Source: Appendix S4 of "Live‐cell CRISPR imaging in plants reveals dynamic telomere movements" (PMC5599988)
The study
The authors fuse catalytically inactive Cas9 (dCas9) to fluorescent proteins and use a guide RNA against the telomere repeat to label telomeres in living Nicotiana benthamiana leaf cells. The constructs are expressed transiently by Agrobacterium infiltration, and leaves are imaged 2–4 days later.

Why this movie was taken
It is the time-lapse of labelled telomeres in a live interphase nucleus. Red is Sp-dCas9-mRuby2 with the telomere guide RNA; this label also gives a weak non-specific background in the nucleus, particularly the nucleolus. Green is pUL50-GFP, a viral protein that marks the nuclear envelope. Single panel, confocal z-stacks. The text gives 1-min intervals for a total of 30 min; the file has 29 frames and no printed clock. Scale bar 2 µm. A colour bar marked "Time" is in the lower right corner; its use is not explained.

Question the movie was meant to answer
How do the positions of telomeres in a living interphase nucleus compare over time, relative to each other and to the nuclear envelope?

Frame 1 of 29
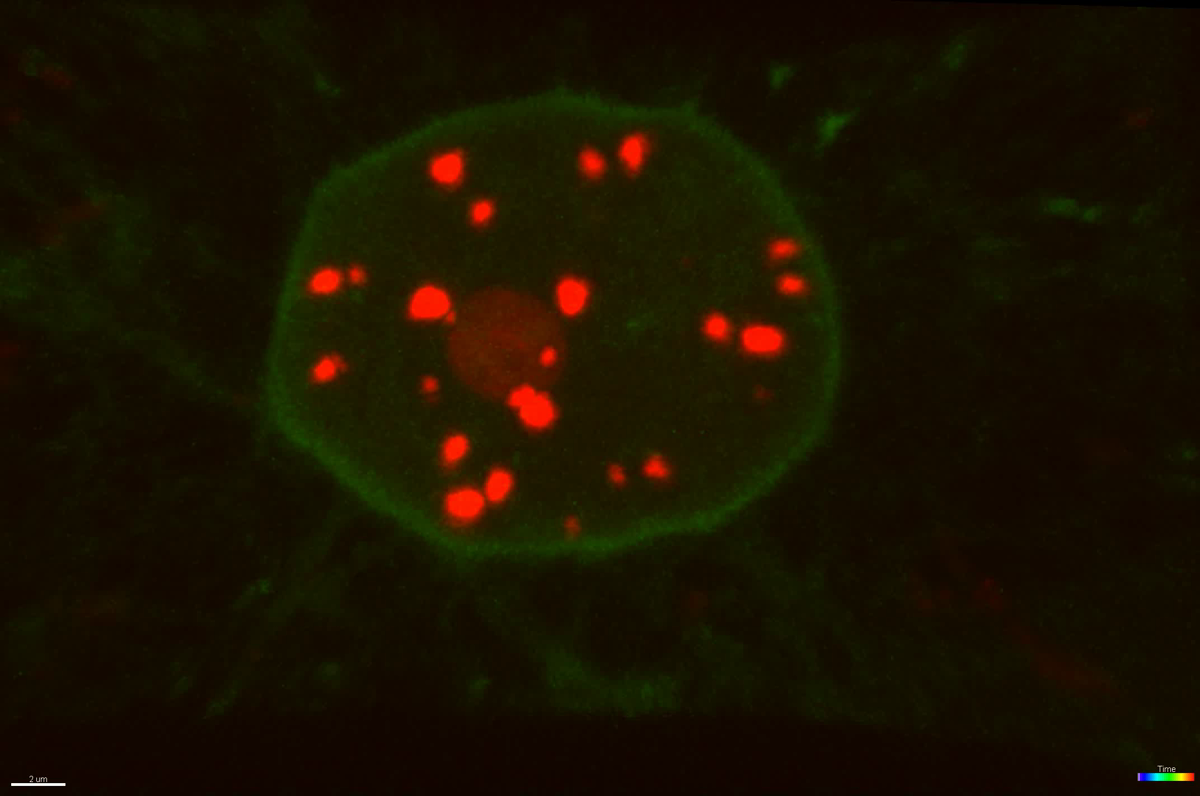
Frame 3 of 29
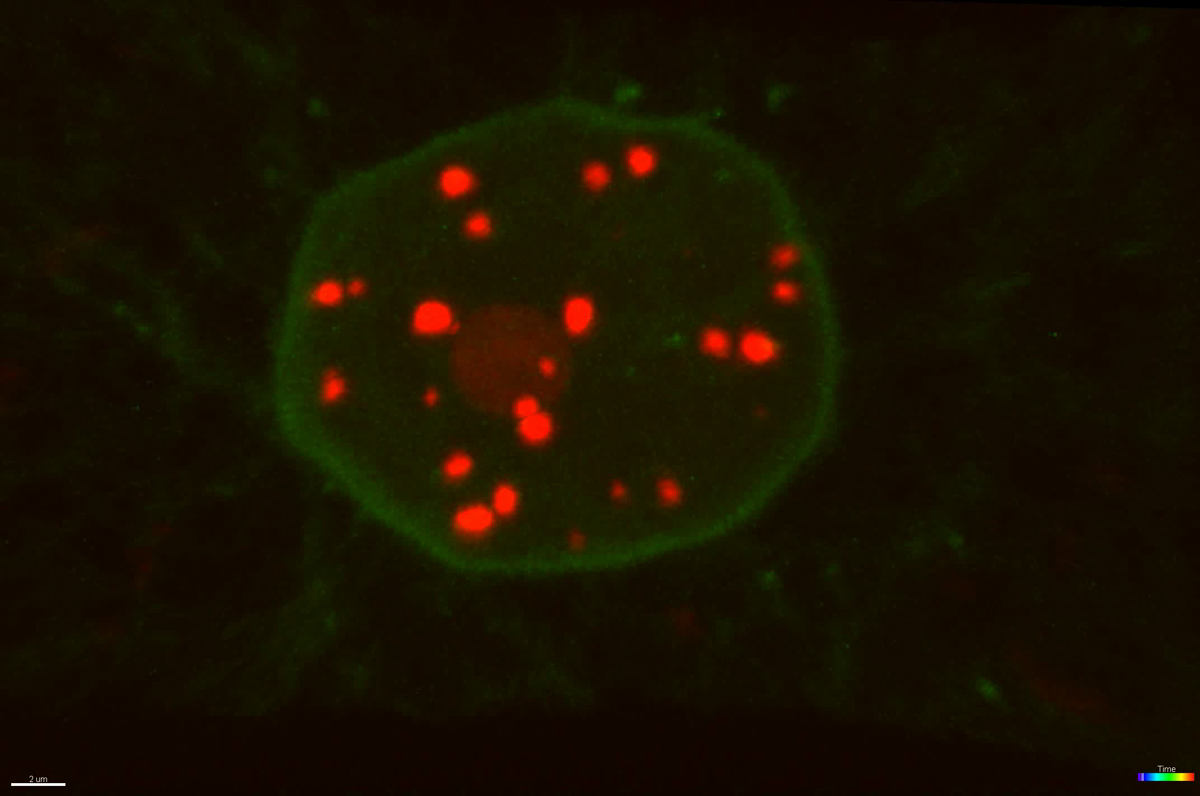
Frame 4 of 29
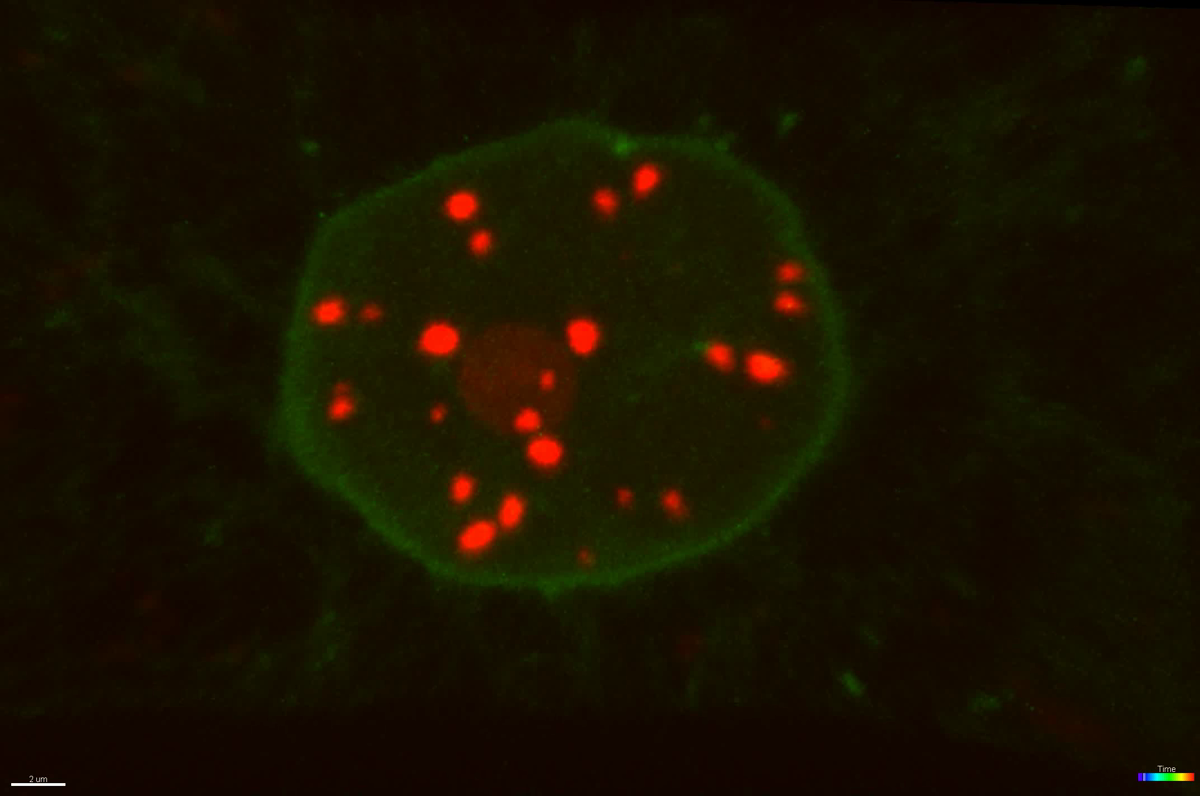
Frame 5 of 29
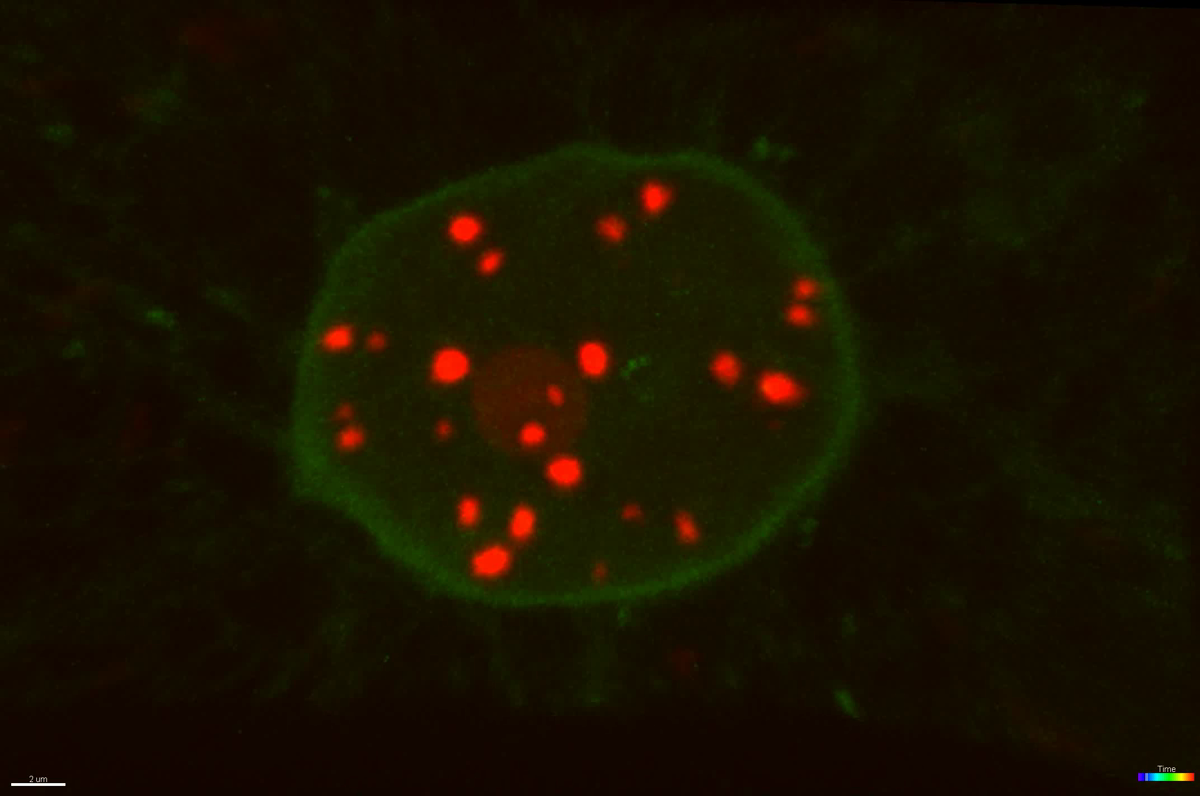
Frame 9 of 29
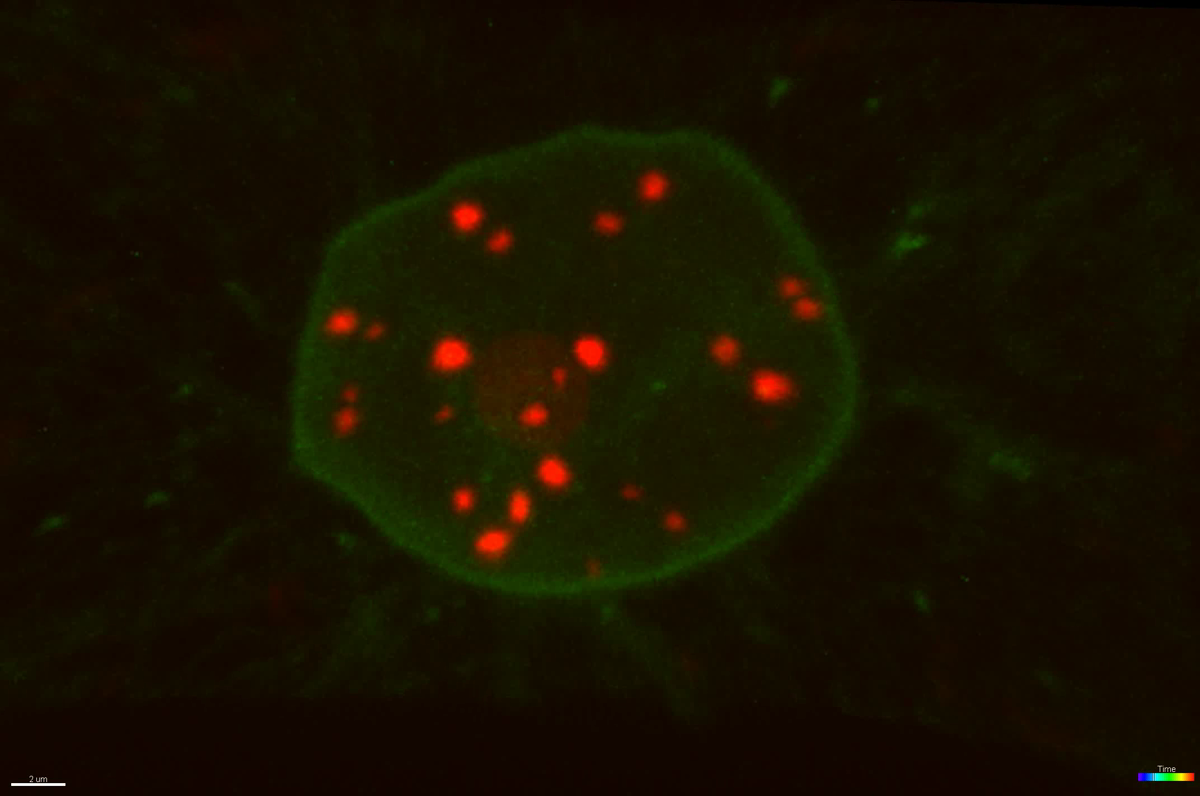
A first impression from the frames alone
The nucleus may roll in its direction of travel, as if its far face were held and its near face carried. Seen: each phase of travel has a matching lead of the near telomeres. In frames 1-10 the nucleus moves about 2 µm across its short axis, and the larger nucleolar partner runs ahead of the smaller the same way. In frames 10-16 both motions partly reverse. In frames 16-29 the nucleus travels along its long axis. By eye, the larger partner goes about 5 µm, the envelope about 3.6 µm and the smaller partner about 2 µm. From the notes: 3D tracking (Appendix S6) puts the larger partner in front. Inference: translation and roll are coupled. Drag on the near face with the far face held by cortex or wall would do this, like a ball rolling with slip. The notes treat shift and roll as separate motions. Skew from the nucleus moving during a z-stack should vanish at rest, but the separation persists through the slow frames 6-9.

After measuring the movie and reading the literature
Plant nucleus tilts, then shears, as it drifts
In the one leaf-cell nucleus that could be tested, telomeres nearer the viewer outran deeper ones; early on this came with real tipping, but during the longest drift there was no measurable tipping, as if near layers slid over far ones, so simple rolling does not explain the whole movie.

This rests on one nucleus, with depth read from rendered spheres. Raw z-stacks, other nuclei and reversed scan order, which the rolling claim needs, were not available.

The nucleus drifts for about half an hour while telomeres near the viewer run ahead of deeper ones. The reader's distances are right: over frames 16-29 the envelope centre moves 3.6 µm left, the larger nucleolar telomere 4.95 and the smaller 2.0. The lead is nucleus-wide: 7 of 8 near telomeres, but 1 of 9 far ones, go further left than the median.

Appendix S6 tracks the same nucleus in the same view. It is best read as a perspective view, so parallax explains about 1 of the 2.95 µm gap, and sphere size gives a separate depth reading.

Rolling needs two signs together: near telomeres lead, and one side rises as the other sinks. Early, both occur: 10.2±1.0° and 10.9±2.7°, then -15.4±1.6° and -13.1±2.4°. Telomere-pair distances, which rotation cannot alter, show no shear then. The nucleus really tips, though not cleanly as a solid: the second window also carries apparent strain of -11% and +27%, and the match in size depends on the assumed lens.

In the late leftward drift the lead is -13.8±1.7° but the tilt -1.7±1.4°. Simulated rolling would have shown -12.8±2.3°, and changing the lens does not rescue it. Leaving out any telomere changes little. Pair distances change as a shear of 11.4±1.3° predicts, and all three non-overlapping windows of that drift show lead without tilt, though they are one event. Scan skew is unlikely because lead follows displacement (R2 0.75) more than speed (0.14).

Coupling to travel is weak. Minute by minute, true tilt against travel gives r = -0.17 and 0.12, and lead against travel 0.25 and 0.49; most shift tests are not significant. Tilt grows in frames 5-9 with little travel, reverses at 9-10 while travel continues, and is absent at 21-23. Also unexplained: spheres grow 10% while their spread grows 3%.

Seen: depth-ordered lead, early tilt, late shear of the telomere array. Untested: drag, a held far face, circulation inside the envelope, and any generality.

The paper states that nuclei moved in three dimensions and removes translation and rotation by rigid registration. Fig. 4 does not relate turning to travel; Fig. 2a appears to show this nucleus as a still; Fig. 3 shows FRAP. The source is the nearest paper opened. What remains new is the split between tilt and shear in one nucleus.

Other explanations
1. Rigid roll tied to travel, as proposed (about 12%). For: lead follows travel over long lags (lag 8 r 0.84 in y, 0.89 in x), and early tilt is real. Against: true tilt versus travel per minute r = -0.17 (y) and 0.12 (x); lead versus travel per minute 0.25 and 0.49 with circular-shift p 0.071 and 0.036, not significant at several lags; lag-8 tilt p 0.143 and 0.429. Pitch grows in frames 5-9 (+7.7°) with -0.34 µm travel, reverses at 9-10 (-5.3°) with +0.92 µm, is absent at 21-23 (-0.4°) with 1.40 µm. No tilt in the late drift.
2. Shift, tilt and deformation independent of each other (about 18%). Fits the weak per-minute coupling; the shear would then coincide with travel by chance. One nucleus cannot exclude it.
3. Scan skew (under 5%). Lead in x follows position (R2 0.75) more than velocity (0.14), and keeps growing as travel slows in frames 26-29. Scan order is unknown.
4. Perspective parallax: about one third of the late 2D gap; the corrected lead remains at f = 700-1400.
5. Rendering or depth error hiding a tilt (about 5-8%). Against: same measure sees the early tilt and passes the synthetic control.

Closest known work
Nearest opened: PMC5599988 (source, opened): nuclear translation and rotation are acknowledged and removed by rigid registration, and residual telomere motion is reported. Left as new: in this one nucleus, the depth-ordered lead separates into an early tilt and a late shear without tilt.
PMC5100022 (opened, passages): Arabidopsis root telomeres tracked in projections relative to the nuclear mass centre, with differing mobility; no out-of-plane rotation or shear in the passages read.
PMC3972233 (opened, passages): oscillating glioma nuclei; a U87 movie legend says the nucleus does not rotate. It cites Levy and Holzbaur 2008 on dynein-driven nuclear rotation in moving fibroblasts (PMC2819424, not available).
Abstract openings only: PMC13680970 (indirect effects and flow on organelles in N. benthamiana), PMC9225503 (coherent chromatin motion in human cells).
My searches covered titles and abstracts only, so absence there is weak evidence.

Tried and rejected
Automatic linking of S4 dots broke tracks at merges; S6 spheres were fitted instead. A rigid 3D fit left 8.5 px rms, and freeing focal length gave f = 3347 px with a 30 µm deep cloud; per-frame affine fits were used. A first unrobust fit contained a -8 µm depth outlier and -20% depth strain; three poorly fitted dark or occluded spheres were dropped. In that first fit the early tilt was less certain (8.6±3.6°). S7 could not be matched. Travel-roll coupling by circular shift was mostly not significant. A tank-treading envelope model was considered but cannot be told from plain shear at this precision.

